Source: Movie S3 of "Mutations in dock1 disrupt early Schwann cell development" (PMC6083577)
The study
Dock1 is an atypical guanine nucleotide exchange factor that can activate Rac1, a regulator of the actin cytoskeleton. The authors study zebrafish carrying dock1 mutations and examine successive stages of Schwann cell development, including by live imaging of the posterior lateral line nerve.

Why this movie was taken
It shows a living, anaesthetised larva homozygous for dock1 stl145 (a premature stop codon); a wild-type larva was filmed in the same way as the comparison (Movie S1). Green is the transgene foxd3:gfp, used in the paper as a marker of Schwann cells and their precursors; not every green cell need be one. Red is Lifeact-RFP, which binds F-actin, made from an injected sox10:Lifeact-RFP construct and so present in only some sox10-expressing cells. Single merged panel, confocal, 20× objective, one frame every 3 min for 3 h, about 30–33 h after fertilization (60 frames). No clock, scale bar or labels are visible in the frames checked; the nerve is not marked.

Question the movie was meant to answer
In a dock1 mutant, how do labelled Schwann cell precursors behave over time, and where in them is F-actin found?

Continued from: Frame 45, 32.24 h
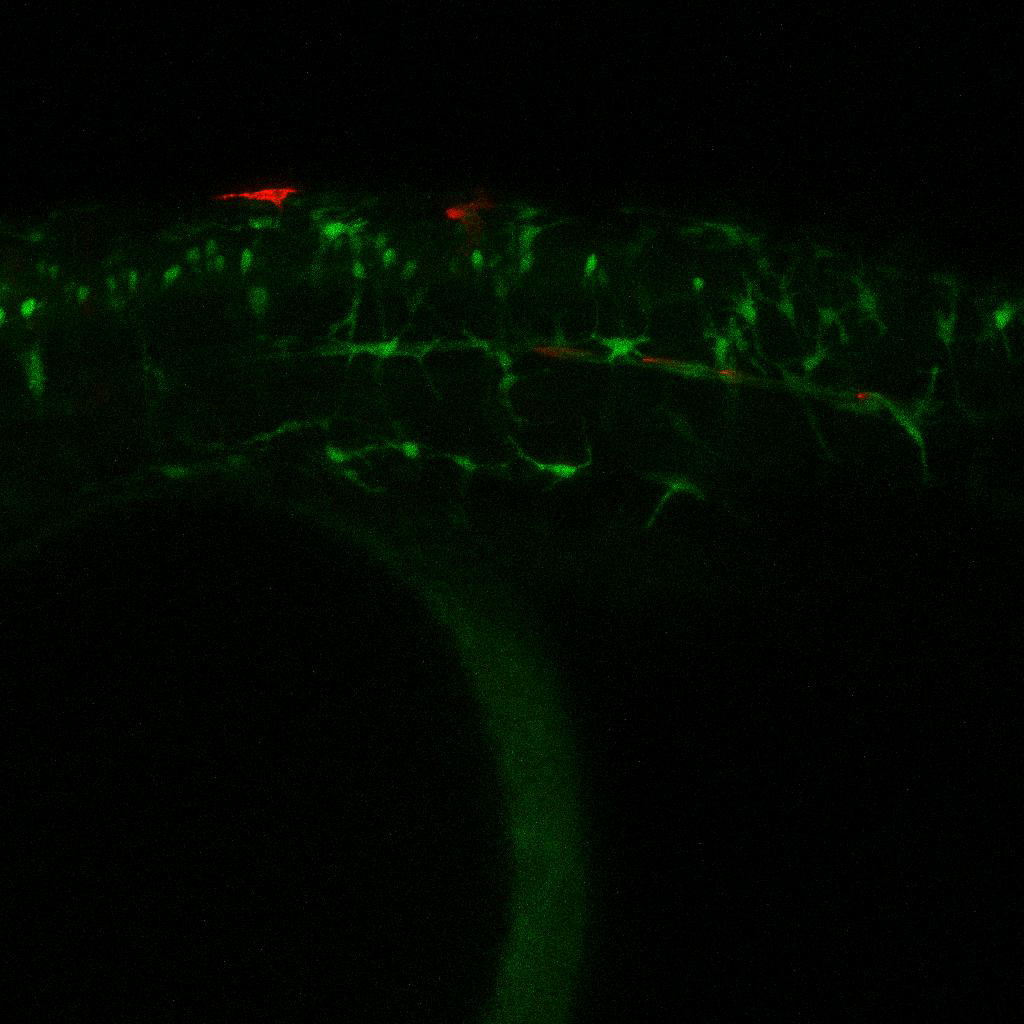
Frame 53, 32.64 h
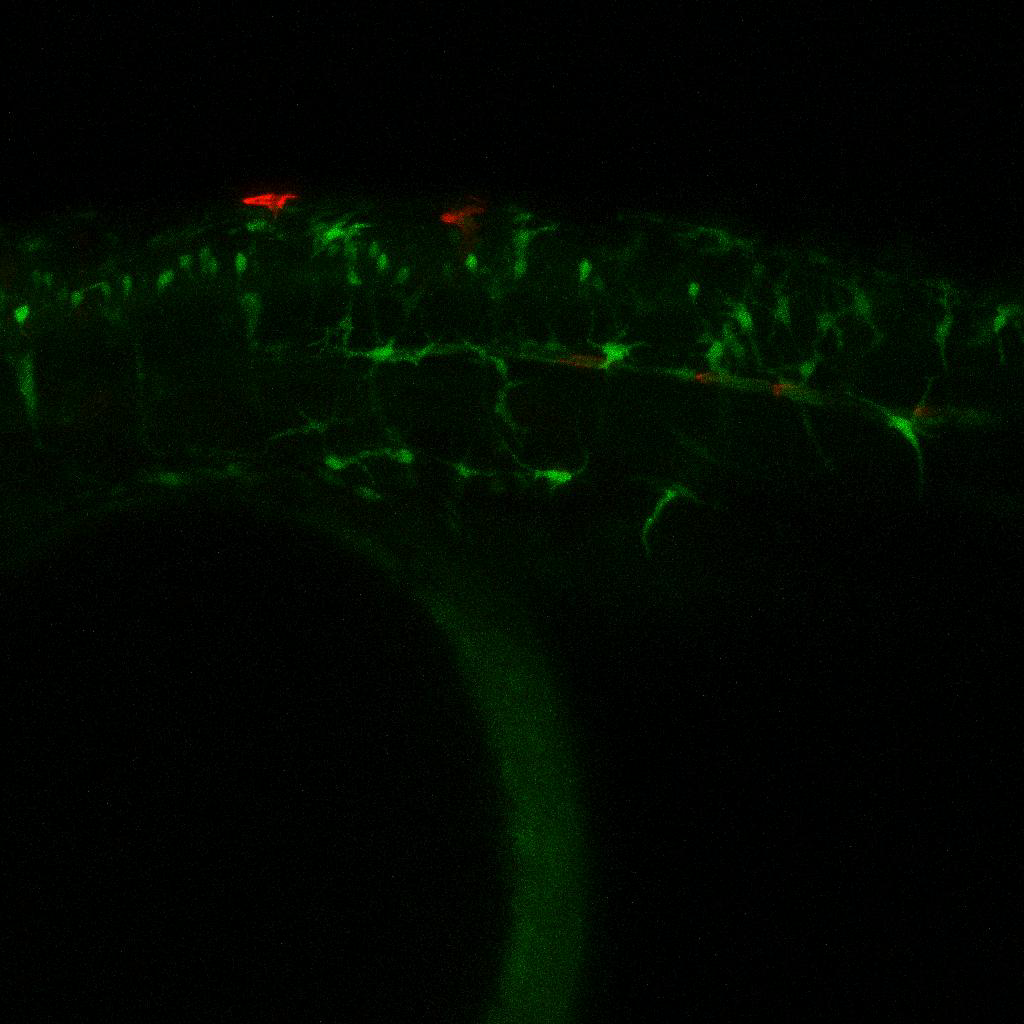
The Lifeact-positive precursors are moving tailward as a spaced-out file, with the frontmost ahead. Its F-actin spot advanced relative to the nearly stationary branched GFP-positive cell, passing that cell's body by about 32.6 h and becoming more diffuse, which again fits the idea that a compact actin focus forms and loosens during movement. The GFP-positive strand behind it has thinned, probably because its rear was drawn forward, while faint GFP signal extends past the branched cell, probably including this precursor's leading process.

Behind, the two smaller F-actin foci advanced at nearly the same pace, so the spacing among the three leading cells hardly changed. The following one condensed by about 32.49 h against the trunkward side of a GFP-positive body, perhaps its own cell body, as expected of a contractile rear. The broader last cell moved less and is only now reaching the stationary body beside the nerve, so the gap ahead of it widened. These separate movements favour several cells in tandem over one long cell. Translocation thus continues in the mutant; normal speed cannot be judged.

Ventrally, one GFP-positive cell lengthened its process while another shortened its curved one.

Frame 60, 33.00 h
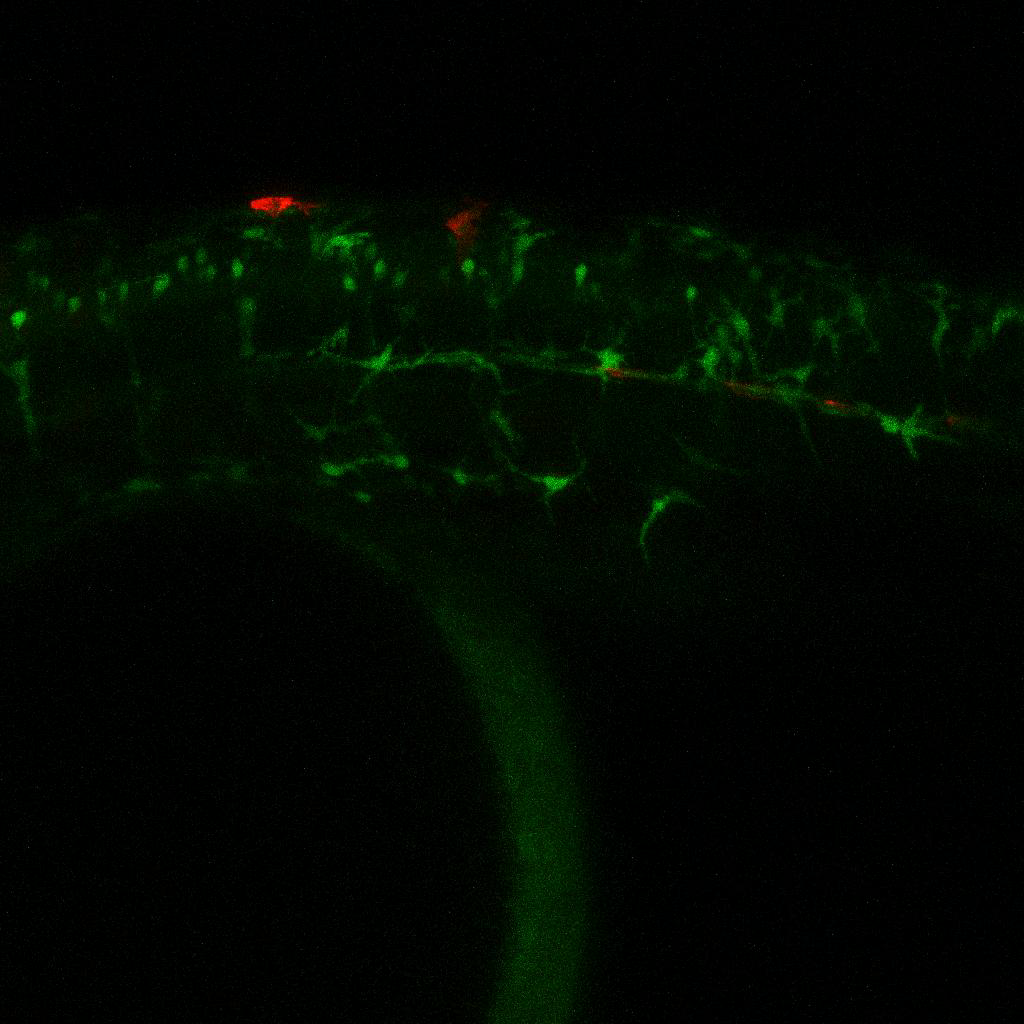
All four Lifeact-positive segments keep moving tailward, and the hindmost has now squeezed past the stationary GFP-positive body beside the nerve. Its broad F-actin streak reached the body and shortened into a compact patch there by 32.85 h, then re-emerged as a thin streak on the tailward side. Both cells ahead of it had brightened at this spot too, which suggests that precursors contract their actin network to pass a fixed neighbour. Similar foci also formed in open stretches of nerve, however, so the neighbour may not be their cause.

Ahead, one focus stretched into a streak while the next condensed and neared the branched GFP-positive cell. The frontmost segment advanced less and is dim, so the gap behind it narrowed for the first time.

The branched cell withdrew its long ventral process and put out shorter ones, and the process descending from the nerve thinned near its origin.

Over three hours, then, dock1 mutant precursors migrated throughout, with changing F-actin foci that mostly trailed, so Dock1 is probably not essential for this movement. Whether the speed is normal requires the wild-type movie.

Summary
Schwann cell precursors, derived from the neural crest, migrate on sensory axons, turning over actin to extend forward and pull their rears along. In this dock1 mutant they began as an elongated foxd3:gfp chain with three Lifeact-positive stretches (30.00 h). The frontmost labelled cell moved tailward from the first minutes and never stopped for long, while its F-actin passed through rings, crescents and patches. The middle cell crept after it, stalled beside a nearly stationary GFP-positive body from about 31.1 to 31.6 h, then slipped past. The largest stretch, showing two compartments at 30.25 h, resolved into two cells: the tailward one left first, and the trunkward one released its rear from about 30.5 h. By 31.78 h a GFP-positive strand bridged the gap ahead of the frontmost cell, and by 33.00 h all four labelled cells lay at or beyond the body. No division was seen; without a membrane label, the count of four rests on following the F-actin segments.

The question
Largely answered for this larva. Labelled precursors persist on the nerve, change shape and migrate tailward as a loose file, best seen by comparing 30.00, 30.61, 31.78 and 33.00 h against the dorsal GFP-positive cells. F-actin lies along margins in thin streaks (30.25 h) and in changing foci. Most often the brightest F-actin sits at the trunkward, trailing end with fainter signal ahead, though this bias weakens at times. The wild-type larva (Movie S1), with similar body-segment spacing in the image, also shows labelled precursors moving tailward, with F-actin bright at the rear of the hindmost cell. Over three hours the mutant cells covered at least as much ground: the hindmost in each larva went about equally far, and the mutant's frontmost cell about twice that. The wild-type labelled cells stayed closer together, but mosaic labelling could explain this. Zygotic Dock1 is therefore probably not essential for this movement, though maternal Dock1 or other Rac activators could compensate. One larva per genotype cannot establish normal speed, cell number or actin distribution, nor test later stages; reduced myelination and evidence of delayed radial sorting are reported for this allele (PMC11921805).

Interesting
First, the middle cell stalled at the stationary GFP-positive body, and it and both cells behind brightened their F-actin there before moving on (31.6, 32.0 and 32.85 h). This could be contraction to squeeze past an obstacle or a response to contact, but similar foci formed elsewhere. Confidence is low to moderate; ablating that cell, with membrane and myosin reporters in the migrating ones, would test it.

Second, F-actin foci form, loosen and return at the rear of the moving frontmost cell (31.07, 31.47 and 31.98 h), suggesting a contraction cycle. Trailing bias is fairly secure; a cycle is not, because focus, larval shifts and bleaching contribute, Lifeact signal falling steeply in the first half hour even in cells off the nerve. In cultured Schwann cells, active myosin II is higher in the leading process (PMC3522601), so rear contraction cannot be assumed. Faster volumetric imaging with myosin and Rac1 activity sensors, in mutant and wild type, could link foci to displacement.

Third, ventral GFP-positive cells extend, retract and transiently meet processes from near the nerve; by 33.00 h the descending link looks broken. They may be exploring or following motor axons. Remodelling is clear, but contact and identity are uncertain; axon labelling, lineage markers and photoconversion would help.

